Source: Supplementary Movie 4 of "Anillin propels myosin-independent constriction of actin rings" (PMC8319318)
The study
The authors use purified proteins in flow channels, with no cells, to test how anillin, an actin-binding scaffolding protein of the cytokinetic ring, affects the arrangement and movement of actin filaments.

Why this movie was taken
It is the no-anillin control for the assay in which none of the filaments are fixed to the glass. Filaments polymerised from rabbit muscle actin and stabilised with phalloidin are free in an imaging buffer with 0.1% methylcellulose, which helps keep them in a plane near the coverslip. No anillin is present. A single greyscale panel shows fluorescently labelled actin (bright; most likely rhodamine, though the dye is not stated for this movie), imaged by TIRF microscopy at room temperature. The printed clock runs from 00:00 to 01:21, most likely minutes and seconds, over 409 frames (about 0.2 s apart if so). Scale bar 10 µm.

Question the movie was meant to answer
How do actin filaments behave, alone and where they meet one another, when anillin is absent?

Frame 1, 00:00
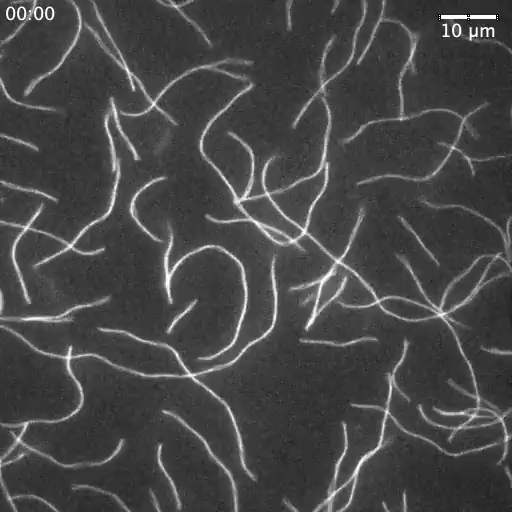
Each line is most likely a single actin filament, a two-stranded polymer about 7 nm wide, locked by phalloidin so that it should neither grow nor shrink appreciably. With no motor and no filament fixed to the glass, the expected driving force is thermal: water molecules buffet each filament, which bends, slides along its own axis and drifts, while methylcellulose slows it and crowds it into a thin layer at the coverslip. In cells, anillin helps link actin filaments in the cytokinetic ring. Here it is absent, so the movie asks what filaments do at their meeting points without a crosslinker, including any weak attraction caused by methylcellulose crowding.

At the start, the filaments form a sparse, disordered layer with no shared direction. They range from a few micrometres to several tens, and they curve smoothly over roughly 10 µm, as expected of a semiflexible polymer whose persistence length is known to be near 10–20 µm. Many cross at wide angles, and only a few lie side by side for several micrometres, as in the brighter pair at the left edge. Some tips look faint or blurred, probably because they fluctuate or rise out of the thin TIRF layer. One frame cannot distinguish chance overlap from attachment; that depends on whether the filaments separate or slide independently.

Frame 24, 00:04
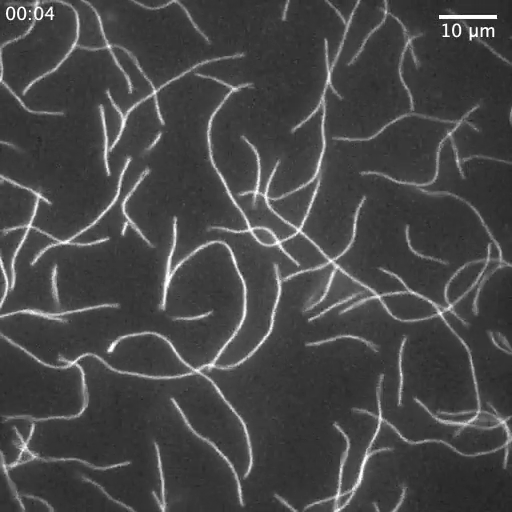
The filaments are wriggling independently, and their meeting points come apart as readily as they form, which argues against lasting attachment at many of them. In the centre, the short curved filament and its neighbour both let go of the long filament they met at the start, and the short one now crosses that neighbour instead. Just below, two filaments that ran close together have bowed apart, opening a small loop between their crossings. The hook-shaped filament briefly parts from its straight partner and then lies against it again, while its other end meets a long filament below.

Thermal motion explains this: directions are mixed, with no shared drift. A free rod about 7 µm long swings from oblique to nearly horizontal, whereas the long filaments mainly bend and keep their overall course, as expected from their greater drag. Contacts that persist, such as the hook's, may reflect weak crowding attraction or simply slow separation; four seconds cannot tell.

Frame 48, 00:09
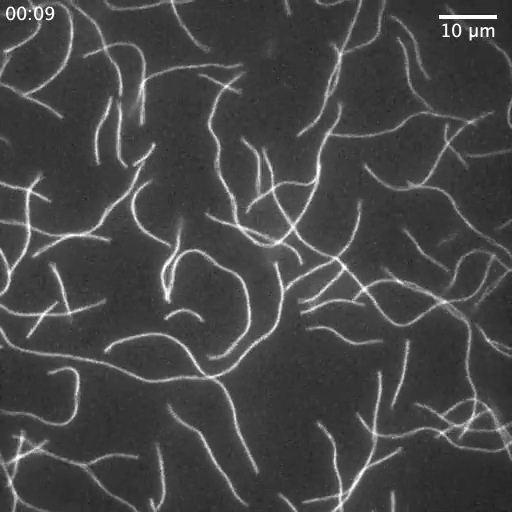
Filaments keep separating where they met, and side-by-side overlaps open and close, as expected if thermal bending can overcome whatever weak attraction holds them. In the centre, the looped pair lies together along several micrometres, opens into a shallow loop, then closes up again. This overlap neither locks nor lengthens steadily, as one might expect if a crosslinker were holding it.

The hook weakens the case for a strong contact: its overlap with the straight partner shrinks to the tip and then a narrow loop opens above that tip, while its far end has come free of the long filament below. Farther left, a sharply bent filament also lets go of that long filament, which straightens, probably releasing bending energy. Two short rods touch at their tips, then part and lie parallel.

Some long filaments still cross, but that need not mean attachment, since they are slow to diffuse clear of one another. No shared drift or gathering into bundles appears.

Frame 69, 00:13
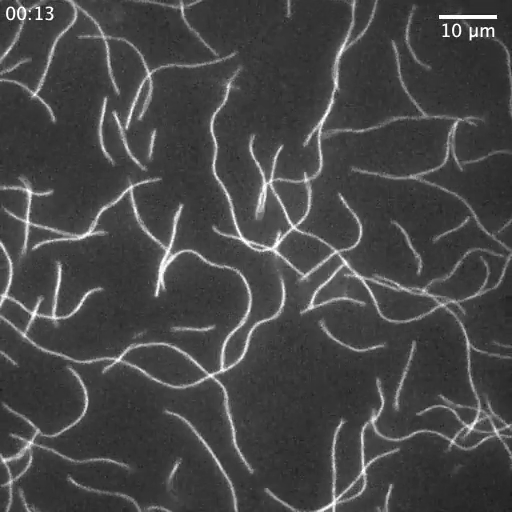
The filaments keep making and losing contacts, but some neighbours stay together longer than the last interval suggested. The hook zips fully against its straight partner within about a second, parts along its length, touches again, parts once more and ends lying across it. The shrinking overlap I described was therefore a fluctuation, not steady release. Its far end swings round to meet the long filament below again. Repeated re-meeting fits slow diffusion in the methylcellulose layer, perhaps with weak crowding attraction; these frames cannot separate the two.

Overlaps also exchange partners. Above centre, one curved filament's tip folds down alongside a short rod, while farther along that filament a neighbour's end peels away.

Bending relaxes at a speed set by length: the short arched rod straightens in under a second, flexes and straightens again, and the curled end at lower left opens out. Neither a lasting bundle nor directed sliding appears.

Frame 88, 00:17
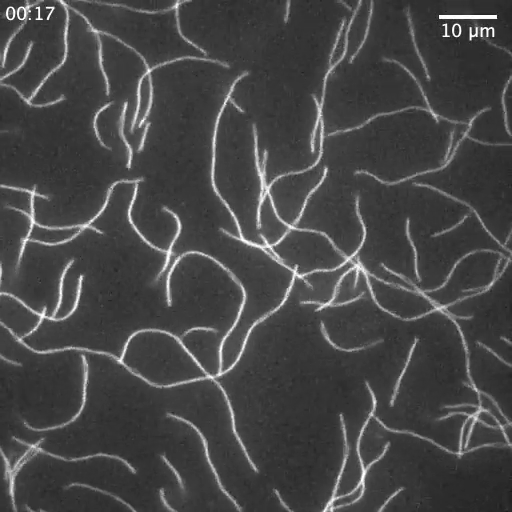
The filaments continue to exchange contacts by thermal bending, and close alignment appears without locking. In the centre, two short filaments that crossed at a wide angle swing almost parallel within about two seconds, then stay close while their separation and overlap keep shifting. Weak crowding attraction could favour this, but so could chance rotation in a thin layer.

The hook closes against its partner, opens a loop, then crosses it. The partner's free upper end curls over, so this rod is flexible too, and the near-straight shape it had before was only one of its fluctuations. To the right, a branch-like junction resolves into two separate filaments, and near the top a side-by-side end comes free of its long neighbour.

Long filaments also reshape: one wavy filament smooths into a broad arc, and the looped filament at lower left draws its tip back to the crossing as its arch bulges, probably by sliding past its neighbour. Its other crossing persists, whether held or simply slow to clear.

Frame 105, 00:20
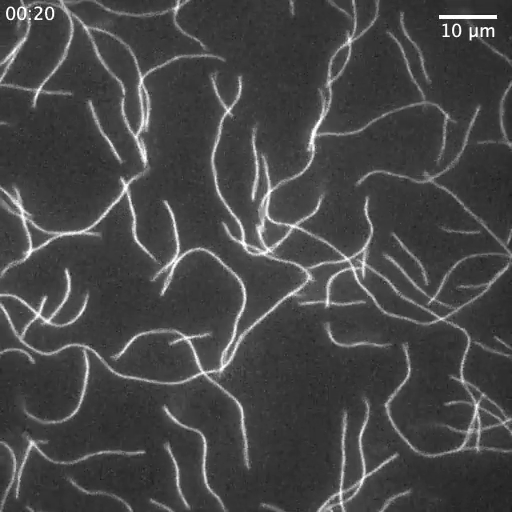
Contacts are still exchanging by thermal bending and lengthwise sliding, and several that looked durable now let go. In the centre, the two short filaments stay aligned until about 00:19, some four seconds in all, then draw apart at one end and now stand separate. Their alignment was therefore reversible, as expected if any crowding attraction is no stronger than thermal motion. At lower left, the arched filament's tip frees itself from the long filament, opening the loop. Its other crossing remains, and crossings far from a tip should be slowest to clear.

The hook's right limb swings against its long neighbour, then a narrow gap reopens between them, while the hook's partner uncurls. At upper right, a curved filament straightens and withdraws its tip from beyond a long filament, probably by snaking along its own axis.

At lower right, a long filament's end leaves one neighbour and meets a free rod tip to tip, mimicking one kinked filament. Annealing is possible, but chance contact is likelier unless they keep moving together.

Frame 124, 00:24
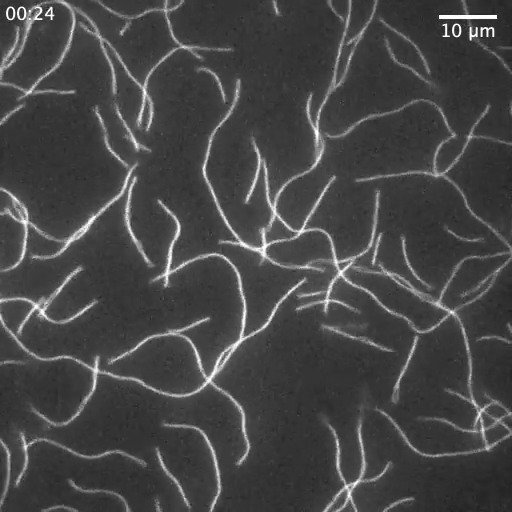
Close alignment by itself does not bind these filaments: overlaps form within a second or two and then loosen, as expected of thermal bending with at most weak crowding attraction. The hook's right limb zips against its long neighbour over several micrometres, but small gaps reopen by the end. Its other end lies alongside its former partner near the tips, then the two splay into a wide crossing. To the left, two filaments that overlapped briefly come to share a longer stretch, which opens a loop and closes again, so overlaps can lengthen without a crosslinker.

The tip-to-tip pair at lower right separates, so that contact was not annealing. A sharp bend in the centre likewise resolves into two filaments drawing apart, and a short curved filament near the top frees itself from a long one's end. Below the hook, a short rod that crossed an arched filament swings until one end lies along it, mimicking a branch.

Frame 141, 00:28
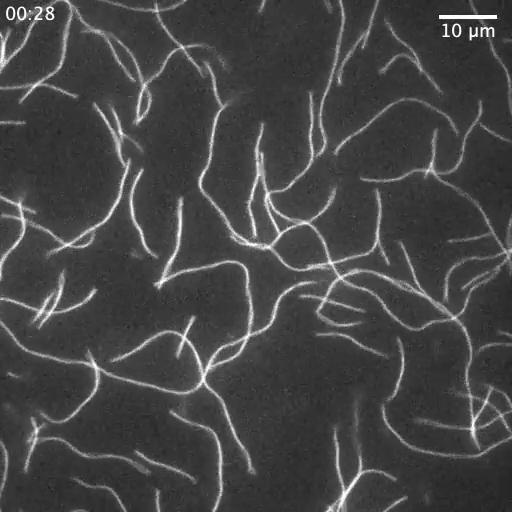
Thermal motion is now bringing filament ends together, so separate filaments briefly pass for longer or sharply kinked ones. In the centre, a short rod works free of the long filament it crossed and meets the left limb of the inverted V end to end, so that limb seems to lengthen within a second. At lower right, a swinging rod likewise reaches the end of a long curved filament. Growth is unlikely with phalloidin-stabilised actin, and the earlier tip-to-tip pair came apart, so chance contact is likelier than annealing.

The hook and its former partner stay in touch, but their crossing slips toward the tips until they meet end to end in an open V; a persistent contact can therefore still slide, whatever holds it. The hook's right limb bows away from its long neighbour, opening a clear loop.

Branch mimics also resolve: the rod below the hook leaves the arched filament, then swings steeply across it, and at upper right an arc's end drifts clear of a long filament.

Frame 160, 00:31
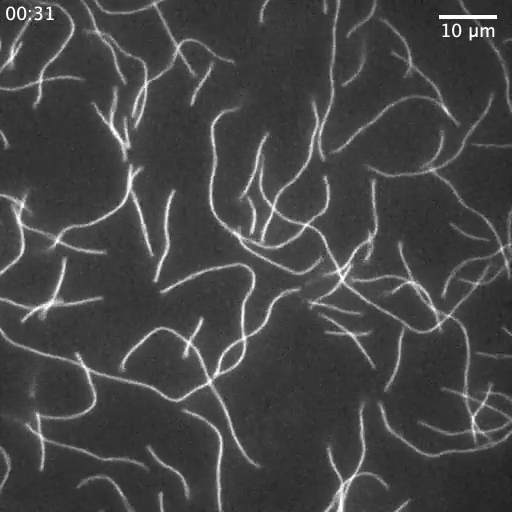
Thermal motion now undoes the end-to-end contacts, which supports reading them as chance meetings rather than annealing or growth. In the centre, the short rod that seemed to lengthen the inverted V's left limb shifts sideways and ends clear of it. At lower right, a gap opens between the swinging rod and the long curved filament. Above centre, another apparent kink splits into a short rod and a long filament, whose freed end then curls away.

The hook and its former partner also separate: their contact, already slipped to the tips, gives way around 00:30 while the rod flexes into an S and straightens again. Their tips stay within a micrometre or two of each other, so they could meet again. Sliding off an end needs less movement than peeling apart a long overlap, so tips are a likely exit route. The hook's right limb closes toward its long neighbour, then bows open between two crossings.

New contacts form too: to the left, a short filament tilts until its upper end crosses the neighbouring arc's tip. The rod across the arched filament remains there, held weakly or just slow to clear.

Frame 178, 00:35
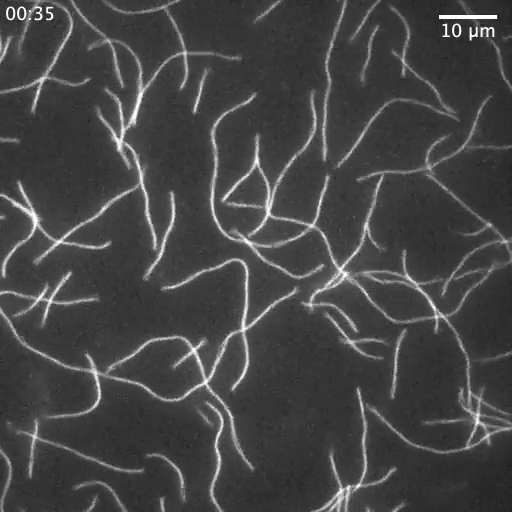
Filaments are now escaping contacts mostly through their ends. The hook's right limb, which was bowed between two crossings of its long neighbour, frees its lower tip within about a second. The loop opens and only the upper crossing, farther from the tip, remains.

To the left, the arc's lower end comes to reach about 5 µm past the filament it crosses, up from about 2–3 µm. Lengthwise snaking could explain this, but the end was faint at first and may partly have settled into the TIRF layer, and the arc's upper tip is now lost in an overlap, so sliding cannot be confirmed. The short filament beside it now seems longer, probably because its upper end has met another end.

Chance contacts also build temporary meshes. The arched filament's free end reaches the long filament below, and in the centre a short rod swings nearly level, closing a triangle with the inverted V. The rod on the arch pivots but stays in contact, so persistence does not require a rigid link. At far left, a tight cluster spreads into distinct crossing filaments.

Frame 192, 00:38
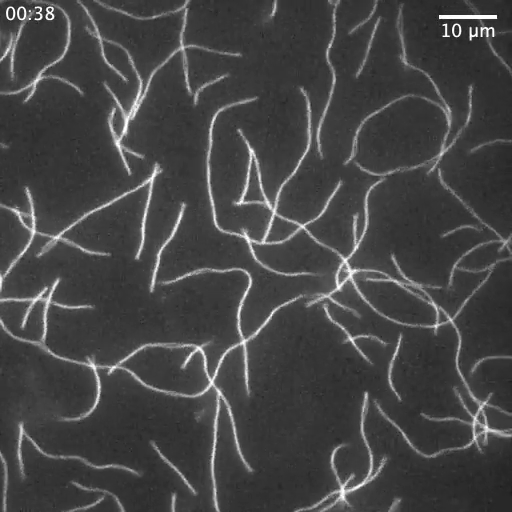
Thermal motion pulls more composite shapes apart, showing that several were separate filaments meeting by chance. To the left, the apparent long filament splits within about a second into a short upper piece and a rod, supporting the end-to-end contact I guessed last time. The rod's upper end stays near the tip of the oblique filament beside it, while its lower end swings clear of its neighbour.

In the centre, the triangle opens, the inverted V's apex separates into two almost parallel filaments, and both contacts then re-form. Losing and regaining an apex within about two seconds fits confined diffusion, perhaps aided by crowding, rather than a rigid link.

At upper right, three filaments together draw a ring-like outline roughly 16 µm wide. An arc's end bends down by about 00:36 to meet the tip of a short filament that crosses a long one, so the join passes for one smooth curve; the long filament's tip then curls up toward the arc's other end. Bending of this size is within thermal reach for actin, so a ring-like outline needs neither anillin nor a motor. The rod on the arched filament still pivots in contact, so its persistence remains unexplained.

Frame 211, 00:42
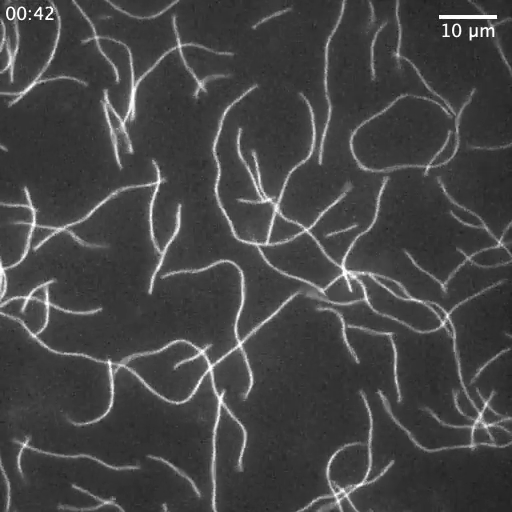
Thermal bending and rotation keep rebuilding the meeting points, and this time a junction turns inside out. In the centre, the inverted V's limbs part at their apex around 00:40, then converge at their opposite ends near the short rod, leaving an upright V. Neither the original joint nor its angle was fixed.

The ring-like outline at upper right also exchanges its joins. The short filament now stands apart on its right side, where the long lower filament runs up toward the arc instead, while two tips meet on its left, first as a corner and then as a smooth curve. The left join is more likely a chance contact than annealing.

Elsewhere, the rod at the oblique filament's tip swings its lower end onto its neighbour. That neighbour is the hook's former partner, and the hook's own tip touches it again near 00:40, so their separation was not permanent. Two filaments at lower right meet end to end, mimicking a sharp kink. The rod on the arched filament still pivots without leaving. No lasting bundle or shared movement appears.

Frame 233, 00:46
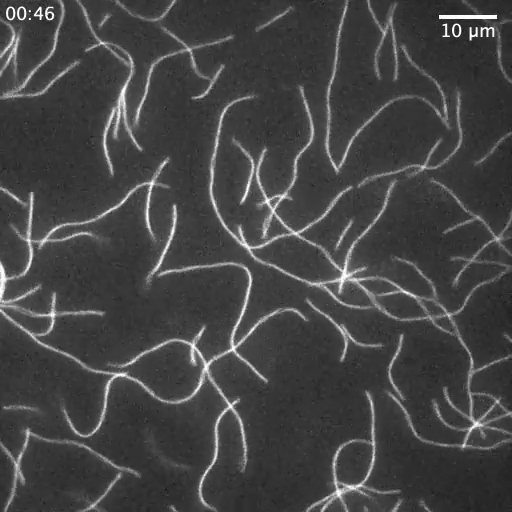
Thermal bending keeps breaking and remaking contacts, and the ring-like outline at upper right falls open. Its left join parts by about 00:43, and the arc's freed tip then swings up to meet the lower end of a long filament, forming a sharp V by about 00:45. This supports chance contact over annealing, since the same tip has simply changed partners. The hook's tip likewise meets its former partner repeatedly and now touches its side.

Overlaps also swap. At upper left, a curved filament peels away from a several-micrometre overlap, while its former neighbour gathers with short rods that splay apart lower down. In the centre, the upright V loses its left limb, while its right limb now seems continuous with the long filament below, probably another tip contact.

At lower right, several filaments cross at one point, making an aster-like star without anillin or a motor, and other filaments converge at the left edge; whether weak attraction helps hold these clusters is unclear. The rod on the arched filament swings steeply yet stays in contact.

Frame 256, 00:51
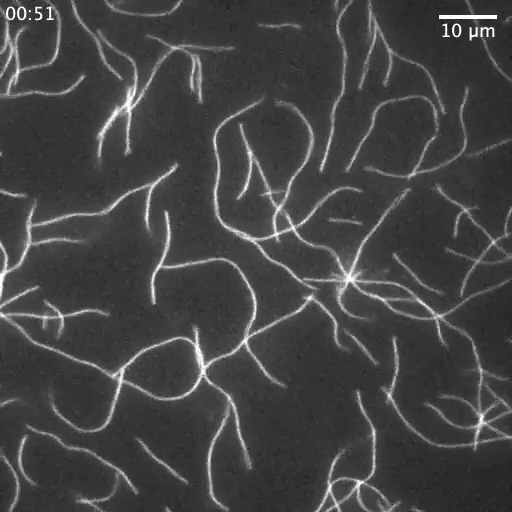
Thermal motion keeps swapping partners, but weak clustering is harder to dismiss. The sharp V at upper right parts within about a second, confirming a chance tip contact. In the centre, two other tips meet near 00:50, briefly passing for one smooth arch, then bend into a corner, so this too looks like a meeting rather than annealing. To their left, the hook's end keeps leaving and rejoining the middle of its former partner, mimicking a branch.

The rod on the arched filament rotates from crossing it to lying along its descending limb. That increases their overlap, as methylcellulose crowding could favour, though free pivoting would also allow it.

Right of centre, a meeting region that filaments have shared on and off since about 00:18 tightens into a second star, while the lower-right one keeps its hub as its arms rearrange. Neither anillin nor a motor is needed to form them; crowding attraction may help hold them. At lower left, a blurred filament sharpens into a rod, probably by settling into the TIRF layer rather than growing.

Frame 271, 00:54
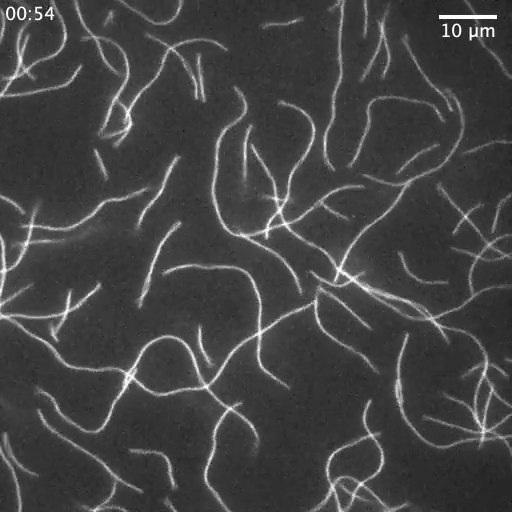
The rod that clung to the arched filament for more than 20 seconds now comes free. It peels from the descending limb within about a second, its lower tip leaving last, and ends beside the limb with a clear gap. Its long stay therefore needed no permanent bond, and the greater overlap last time did not secure it. Slow diffusion, perhaps with weak crowding attraction, is enough to explain it.

Branch mimics also fail. The hook's end leaves the middle of its former partner, touches it again around 00:53, then parts, while above them a forked filament resolves into two. At upper right, an arc and a short rod that met at a corner at the start separate.

The tight star right of centre loses its point-like hub as its arms swing into an elongated, partly side-by-side overlap. Its lower-right counterpart keeps its hub. Crowding could favour such alignment, but whether it lasts remains to be seen.

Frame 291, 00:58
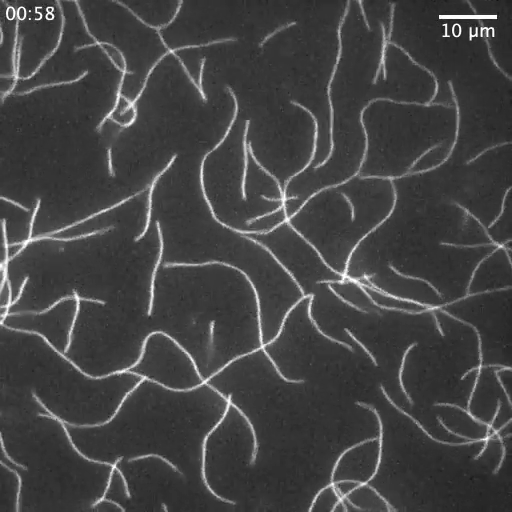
Filaments that looked continuous come apart where their ends overlapped, so several apparent long filaments and crossings were composites. At lower right, a long bowed filament with a brighter stretch, as expected where two overlap, splits within about a second into a short arc and a separate long filament.

The durable crossing at the arch's left foot also loosens: by 00:56 it shows separate tips, and the arch's foot and the lower filament's end now meet the long filament at different points. Ends have lain together there for most of the time since the arch's free end reached the long filament near 00:33, so contacts between ends can also be slow to clear.

To the left, a tiny fragment leaves a rod's tip, tumbles freely for about two seconds, then meets it again, mimicking growth. Right of centre, the elongated overlap opens between its strands and a compact hub returns, so the alignment crowding might favour did not tighten into a bundle.

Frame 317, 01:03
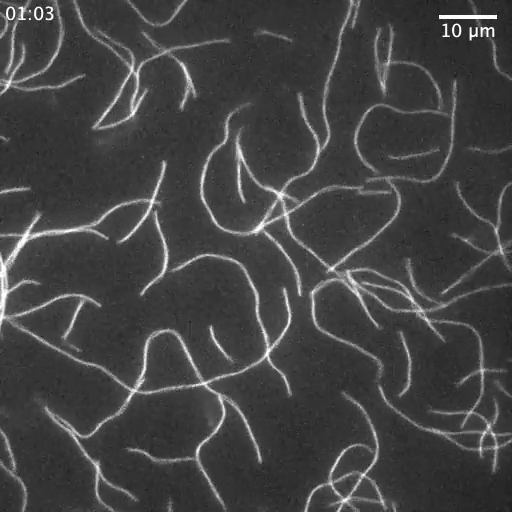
Thermal motion now dismantles a three-way tip junction in the centre, showing again that apparent continuity need not mean a bond. One filament leaves first, by about 01:00, and the other two briefly pass for a single smooth arc. Their tips then slip out of line and part by 01:03. The departed filament meets new neighbours at both ends and again looks longer.

To the upper right, the loop separates from the long filament that seemed to continue into it. A short rod drifts in, briefly bridges that filament to the one on its right, then lies beside the first filament's end. At the arch's left foot, the two separate meeting points converge into one crossing again.

Alignment changes both ways: at left, two splayed filaments close into a brighter overlap several micrometres long, as crowding could favour, while the elongated cluster right of centre opens into loops. At the left edge, crossing filaments have gathered into a dense cluster, with clearly more labelled actin there than at the start; its filaments partly lie out of view, so neither their source nor what holds them can be told. Below centre, a blurred rod sharpens as it turns, probably settling into the TIRF layer.

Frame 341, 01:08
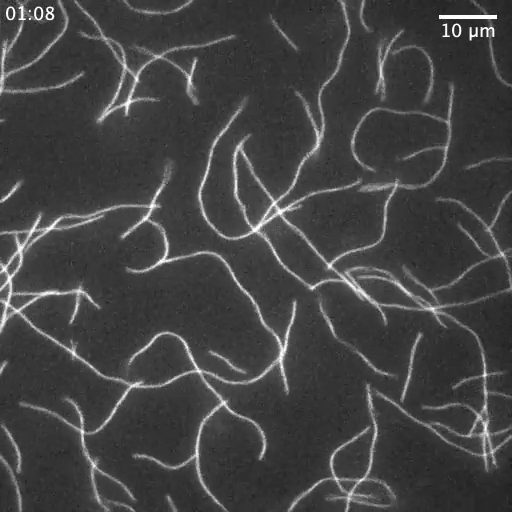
Thermal bending now frees the arch's left foot, confirming that this long-lived crossing was two ends lying together. By about 01:05 the foot has left both the long filament and the filament curving below, whose own tip stays in contact. The arch then widens, probably as bending stress relaxes.

To the left, a tiny fragment meets the hanging rod's tip near 01:04, bends with it as if hinged, then bridges it to the long filament below. By 01:08 the rod has parted and the fragment lies across that filament, so what looked like growth was partner exchange. The hook and its former partner meet again and, from about 01:05, lie together near the hook's tip, so a pair that has parted many times can also stay in touch for several seconds.

The bright overlap at left opens again, so that closeness did not last. Right of centre, a curve that looked continuous separates late in the interval; its upper part meets the tip of a filament from the centre. A tip contact slipping apart is likeliest, though light-induced breakage cannot be excluded. The elongated cluster keeps its loops without tightening.

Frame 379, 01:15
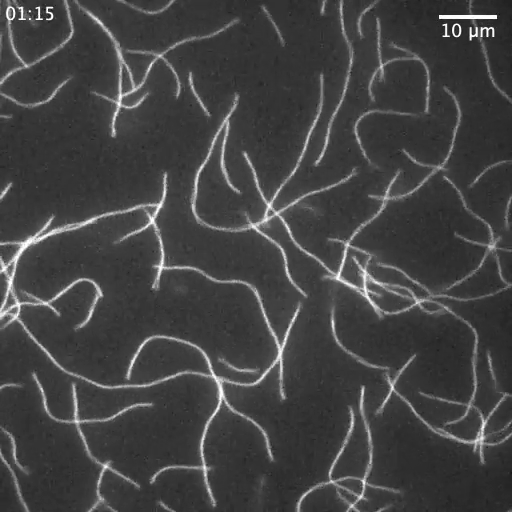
Thermal bending now splits apparent single filaments whose ends had only been overlapping. Above centre, the long filament from the upper edge and the one running down to the central crossing slip apart by about 01:13, leaving two separate tips side by side. The earlier branch there was the second filament's own upper end.

The inverted V in the centre also comes apart, at its apex, by about 01:10. Its short left limb swings free of the crossing below, then its upper end meets the neighbouring long curve, forming a new V.

At left, the reverse happens: a rod lying across a filament slips to its tip, makes a corner near 01:14, then passes for one smooth hook by 01:15. Tips are therefore entry as well as exit routes for these mimics.

Below, the curved filament leaves the long filament by about 01:13. The bright overlap at left closes again after opening briefly, so crowding may favour alignment but does not lock it.

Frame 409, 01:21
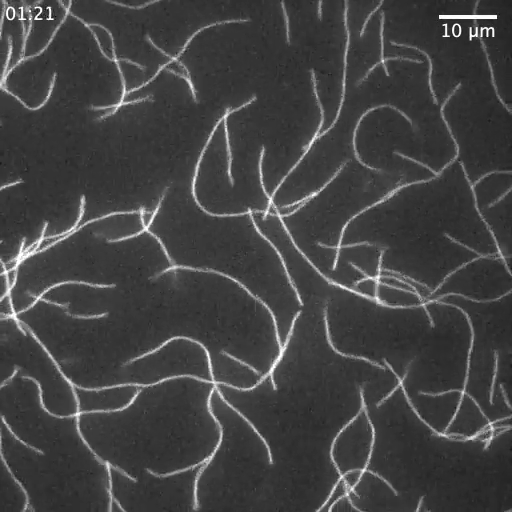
Thermal motion still makes and breaks contacts up to the last frame, and alignment still does not lock. At left, the smooth hook bends back into a corner and parts by about 01:17, confirming a tip contact; the freed rod then swings nearly level. The bright overlap above it splays into a loop within about two seconds, and by 01:21 one filament's tip curls well away from its neighbour, so any crowding attraction there is readily overcome.

New mimics form as quickly. Below, a hanging rod's upper tip reaches the long filament by 01:18, seems to draw back, then meets it again and looks like its branch. Above centre, the two tips that had slipped apart overlap once more. At upper right, the loop leaves the arc and curls into an open C, while two crossing filaments come to overlap near their ends, passing for one long filament.

Not every contact breaks: the original hook and its former partner, in touch since about 01:05, still cross at the end, though their angle keeps changing and no long overlap forms. Without anillin, this movie shows mostly transient contacts and loose, shifting clusters, with no lasting bundle or directed sliding.

